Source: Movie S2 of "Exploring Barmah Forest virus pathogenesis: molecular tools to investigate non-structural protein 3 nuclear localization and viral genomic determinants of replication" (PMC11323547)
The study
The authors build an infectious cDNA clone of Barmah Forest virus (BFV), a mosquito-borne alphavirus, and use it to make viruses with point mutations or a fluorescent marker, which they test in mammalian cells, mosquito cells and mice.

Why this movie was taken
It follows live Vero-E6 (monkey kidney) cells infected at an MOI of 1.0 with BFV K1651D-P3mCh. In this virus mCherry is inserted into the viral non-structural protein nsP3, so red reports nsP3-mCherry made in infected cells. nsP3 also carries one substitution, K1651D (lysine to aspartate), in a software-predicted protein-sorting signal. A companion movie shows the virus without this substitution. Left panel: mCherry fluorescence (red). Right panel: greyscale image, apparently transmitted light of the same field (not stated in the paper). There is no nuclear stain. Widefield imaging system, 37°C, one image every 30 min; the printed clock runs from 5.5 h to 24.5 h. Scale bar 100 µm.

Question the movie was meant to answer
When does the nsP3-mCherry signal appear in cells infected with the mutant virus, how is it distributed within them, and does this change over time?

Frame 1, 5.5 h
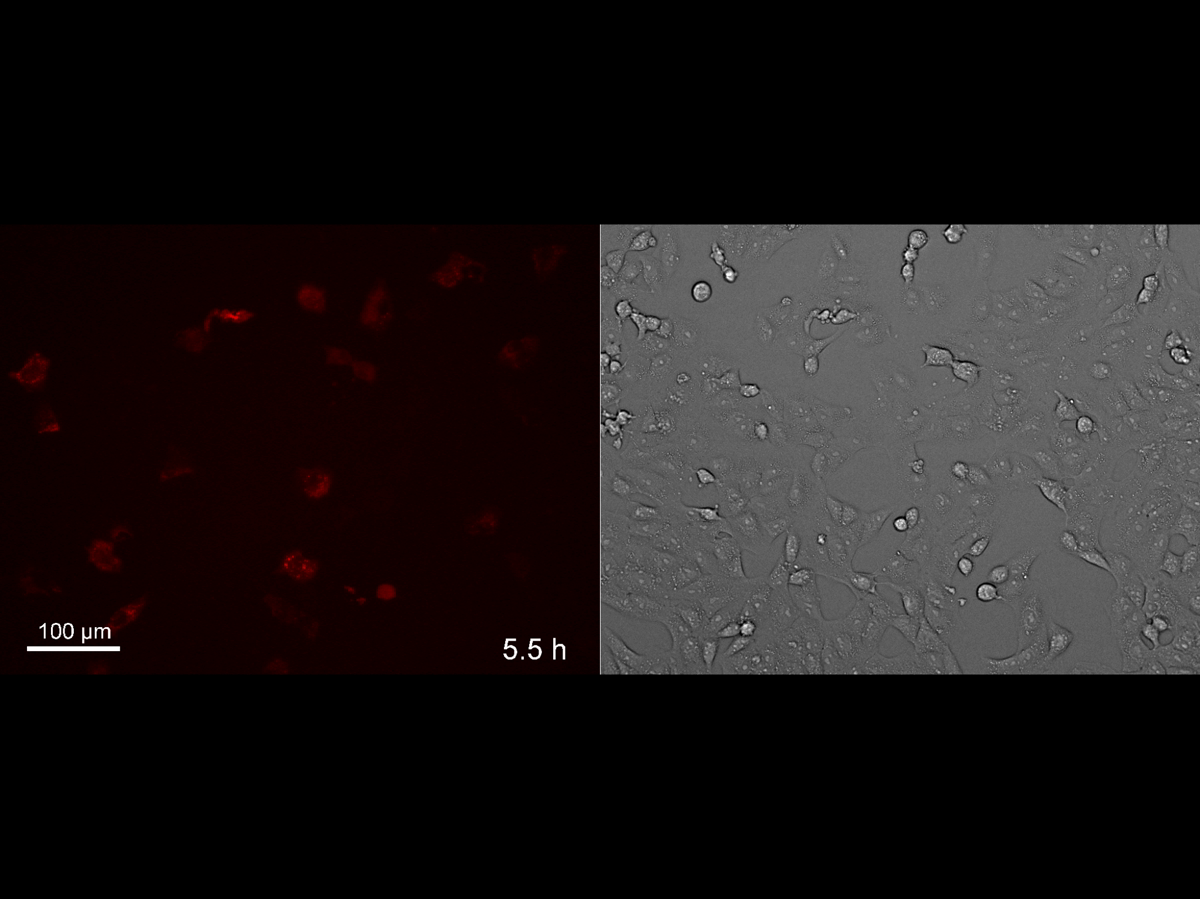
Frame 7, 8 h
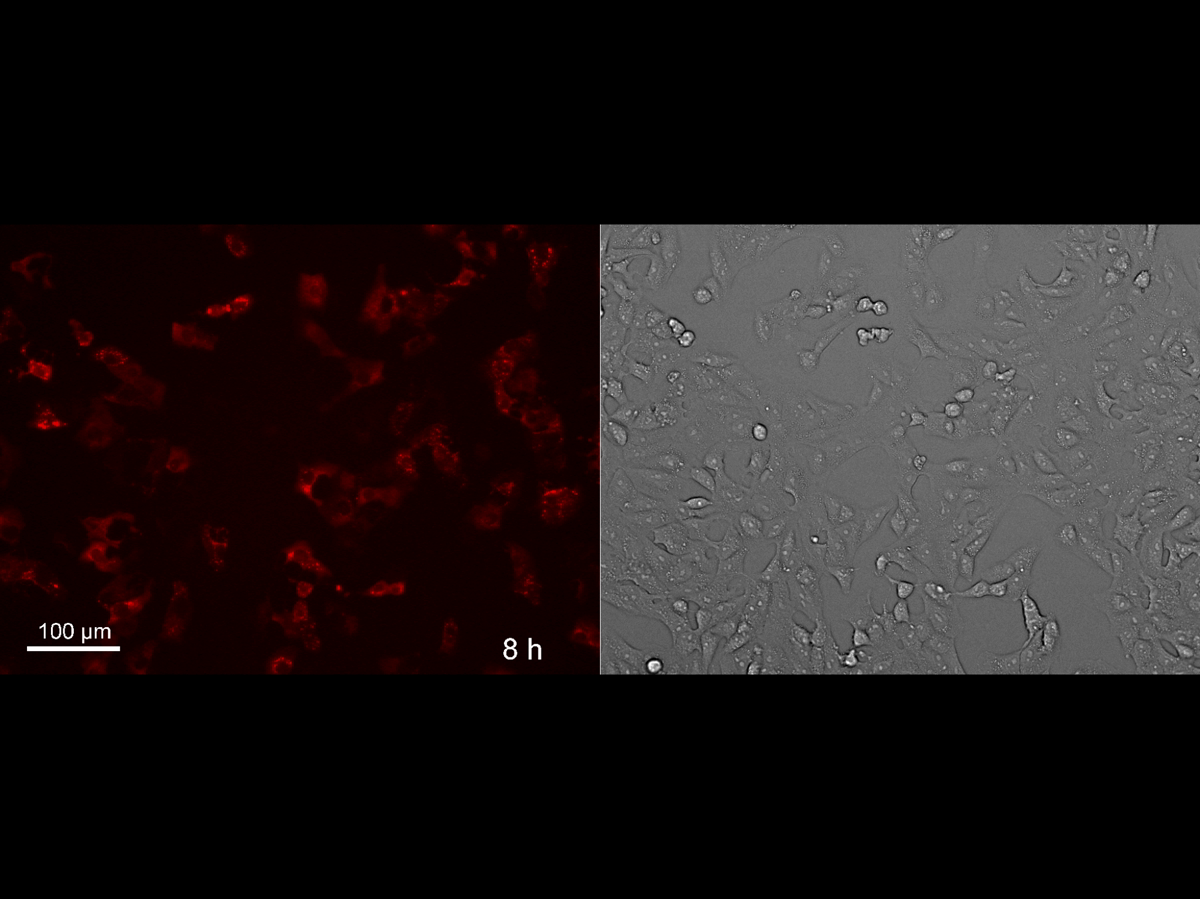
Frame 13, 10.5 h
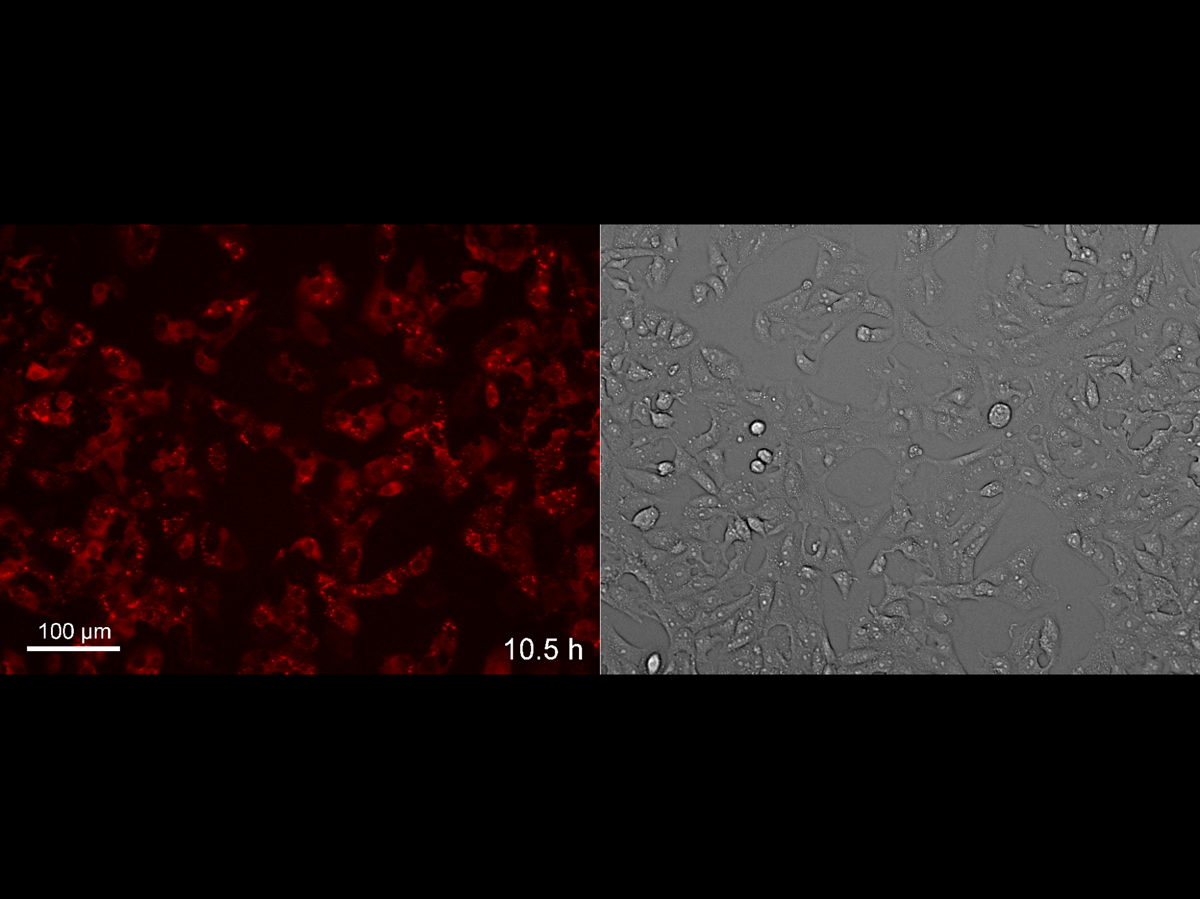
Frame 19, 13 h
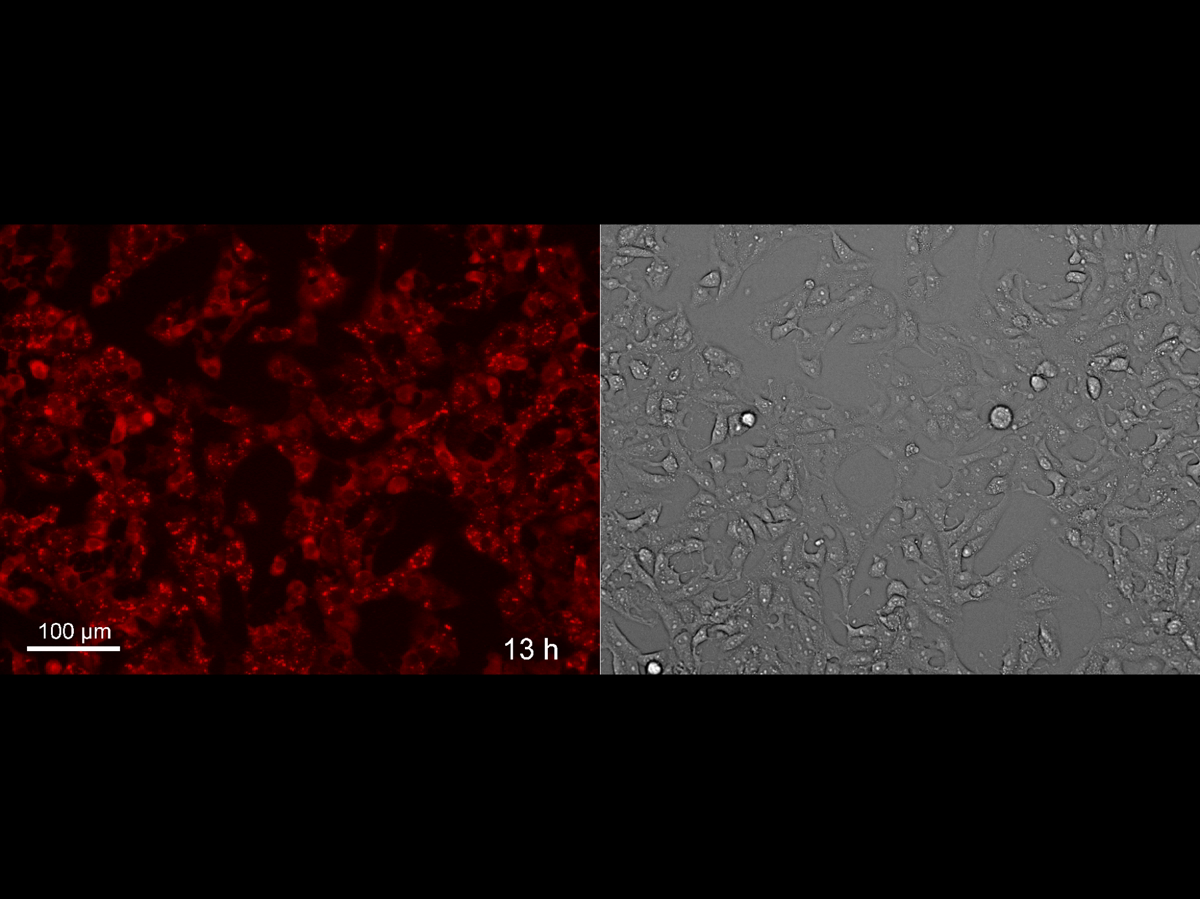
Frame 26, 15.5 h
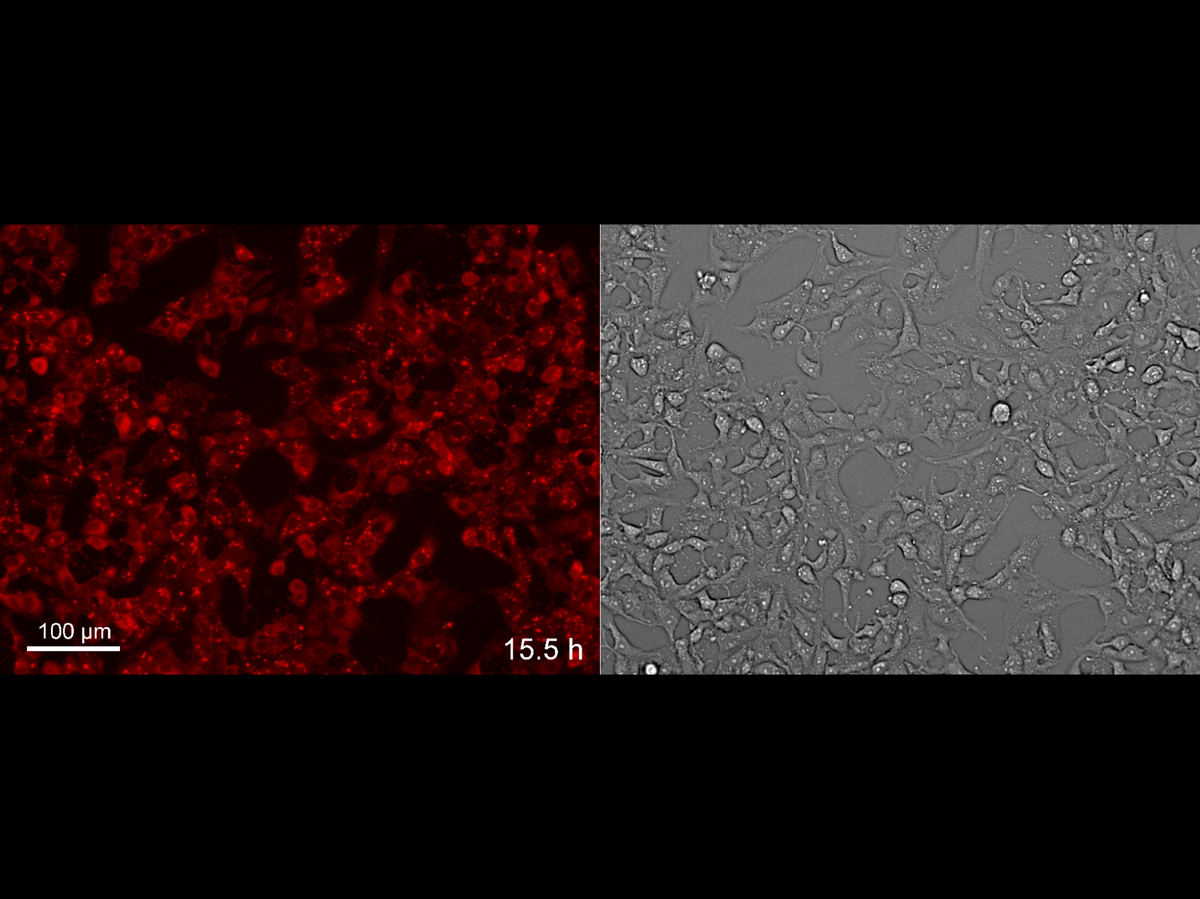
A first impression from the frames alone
NsP3 foci seem to dissolve in rounded, probably mitotic cells and reform in daughters. Seen: infected cells that round show even nsP3 signal without foci; after pairs form, daughters regain dim nuclei and puncta. The large cell had puncta at 9 h and none at 9.5 h, and did not clearly regain them while round. Established: several cytoplasmic condensates dissolve in mitosis under kinase control. Inference: nsP3 granules may obey the same host control, which would make them reversible rather than fixed aggregates. Blur through a thick round cell is the main alternative.

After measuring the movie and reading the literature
Viral protein spots fade in two rounding cells
In two of the five rounded or dividing cells measured, spots of the Barmah Forest virus protein nsP3 that were visible beforehand gave way to an even signal, but none of the five was seen to lose its spots and then regain them, and blur in a thick round cell could explain the change.

Alphavirus nsP3 forms cytoplasmic granules. The first reader proposed that these dissolve when an infected cell divides and re-form in its daughters. The deciding tests, z-stacks with a chromatin marker and a matched non-mitotic rounding control, cannot be run on these movies, and a blur simulation shows that dissolution is not needed to explain what is seen.

What is seen: of five rounded nsP3-positive cells measured, four look evenly red and then appear as pairs within 30-60 min. Two of the five had foci beforehand and lost them from view. The clear case is one large cell. At 7.5-9.0 h it is flat with about 25-28 foci; at 9.5 h it is a smooth round disc. Contrast falls from 0.137 to 0.056 and then 0.025, while measured light drops 18% and partly recovers under a changed aperture. Neighbours keep sharp foci, so focus drift is unlikely. The cell stays round until about 15.5 h, then fragments without dividing; that it was in mitosis is inferred from shape.

What is not seen is the cycle. None of the five shows foci, then none, then foci. Three were dim and unspotted before rounding, so their daughters' foci may be the first ones. The fourth dividing cell lost weak foci in its tips, and its daughters were still smooth at 10.5-11 h.

Is the loss physical? The measurements disagree. Of 254 rounded cells late in infection, only 2% have central contrast at or below 0.04, while the two foci-losing cells measure 0.014-0.034. But those controls are unmatched in size, nucleus and stage, and the other three dividing cells reach 0.050-0.062, inside the control range. A simulated round cell with 30 intact foci gives 0.021-0.041, overlapping the large cell's 0.020-0.055; without foci it gives 0.008-0.014, below every round time of the large cell. That argues against complete dissolution, though real texture was not modelled. I hold blur more likely (about 60%) than partial or full dissolution (about 33%).

In the companion movie two rounding cells look evenly red, but neither had foci before, so loss is untestable there.

The paper's text, legends, Figs 5 and 6 and Fig S1 do not address dividing cells. The nearest work opened reports static, long-lived chikungunya nsP3 granules; DYRK3 is described as promoting disassembly of host stress granules, and of speckles at mitotic entry. If real, loss of nsP3 granules in mitosis would be a new case of a known kind; cause and re-formation are untested.

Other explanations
(1) True dissolution of nsP3 granules at mitosis, E and F only: for, fast loss of visible foci, light roughly kept, smoother than 98% of late rounded cells; against, blur model fits and E exceeds the no-foci model, one clear cell only, chikungunya nsP3 granules show no FRAP recovery and can persist for days. About 33%.
(2) Blur or projection: for, simulation, some smooth late rounded cells; against, most late rounded cells keep visible structure. About 60% for E and F.
(3) No foci yet: for, A, B and D dim and unspotted before rounding; against, weak foci below detection are possible. About 80% for A, B and D; excluded for E.
(4) E rounds for a non-mitotic reason: for, it never divides and fragments about 6.5 h later; against, only its shape. About 25%; compatible with (1) or (2).
(5) Focus drift, bleaching or splice: against, neighbours keep sharp foci in the same frames and red mean rises smoothly. Under 5%.

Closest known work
Nearest: PMC6069192 (opened, passages), live imaging of SNAP-nsP3 in human cells carrying a persistent chikungunya replicon. Same: nsP3/G3BP granules followed live. Differs: granules persist for hours to days with no FRAP recovery; the text has no match for mitosis, dividing or daughter. Left as new, if true: loss of nsP3 granules in mitosis.
PMC8097338 (opened, passages): describes DYRK3 as promoting disassembly of stress granules, and of SC35 speckles on entry into mitosis. Same: host-kinase control of condensates; differs: no virus.
PMC5515888 (opened, passages): SNAP-nsP3 with G3BP; no mitosis match.
PMC6594655 (opened, passages): G3BP clusters replication complexes; no mitosis match.
PMC13285845, PMC7905232, PMC5767282 (opened): nsP3 reviews, no mitosis match.
PMC8561643 (opened, passages): rotavirus condensates dissolved by diols; no mitosis match.

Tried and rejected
Automatic search for sudden rounding in both movies at two settings; many later hits were neighbours, debris or floating cells and were rejected by eye, so the cell count is not exhaustive. Searched those hits for foci, then none, then foci: 0 found. Return of foci in E after 16 h could not be read: it was fragmenting and neighbours overlap it; its contrast rise to 0.07-0.08 from 16.5 h is not taken as foci. Late rounded cells as blur control: not matched for size, nucleus or expression; a matched control was not run. Blur simulation: assumed optics and sphere; it argues against needing dissolution. With the 6-px disc D (0.105) is no smoother than late rounded cells (median about 0.10), partly from its off-centre window. Ten searches returned no title or opening on nsP3 in mitosis; closed papers were not reachable.

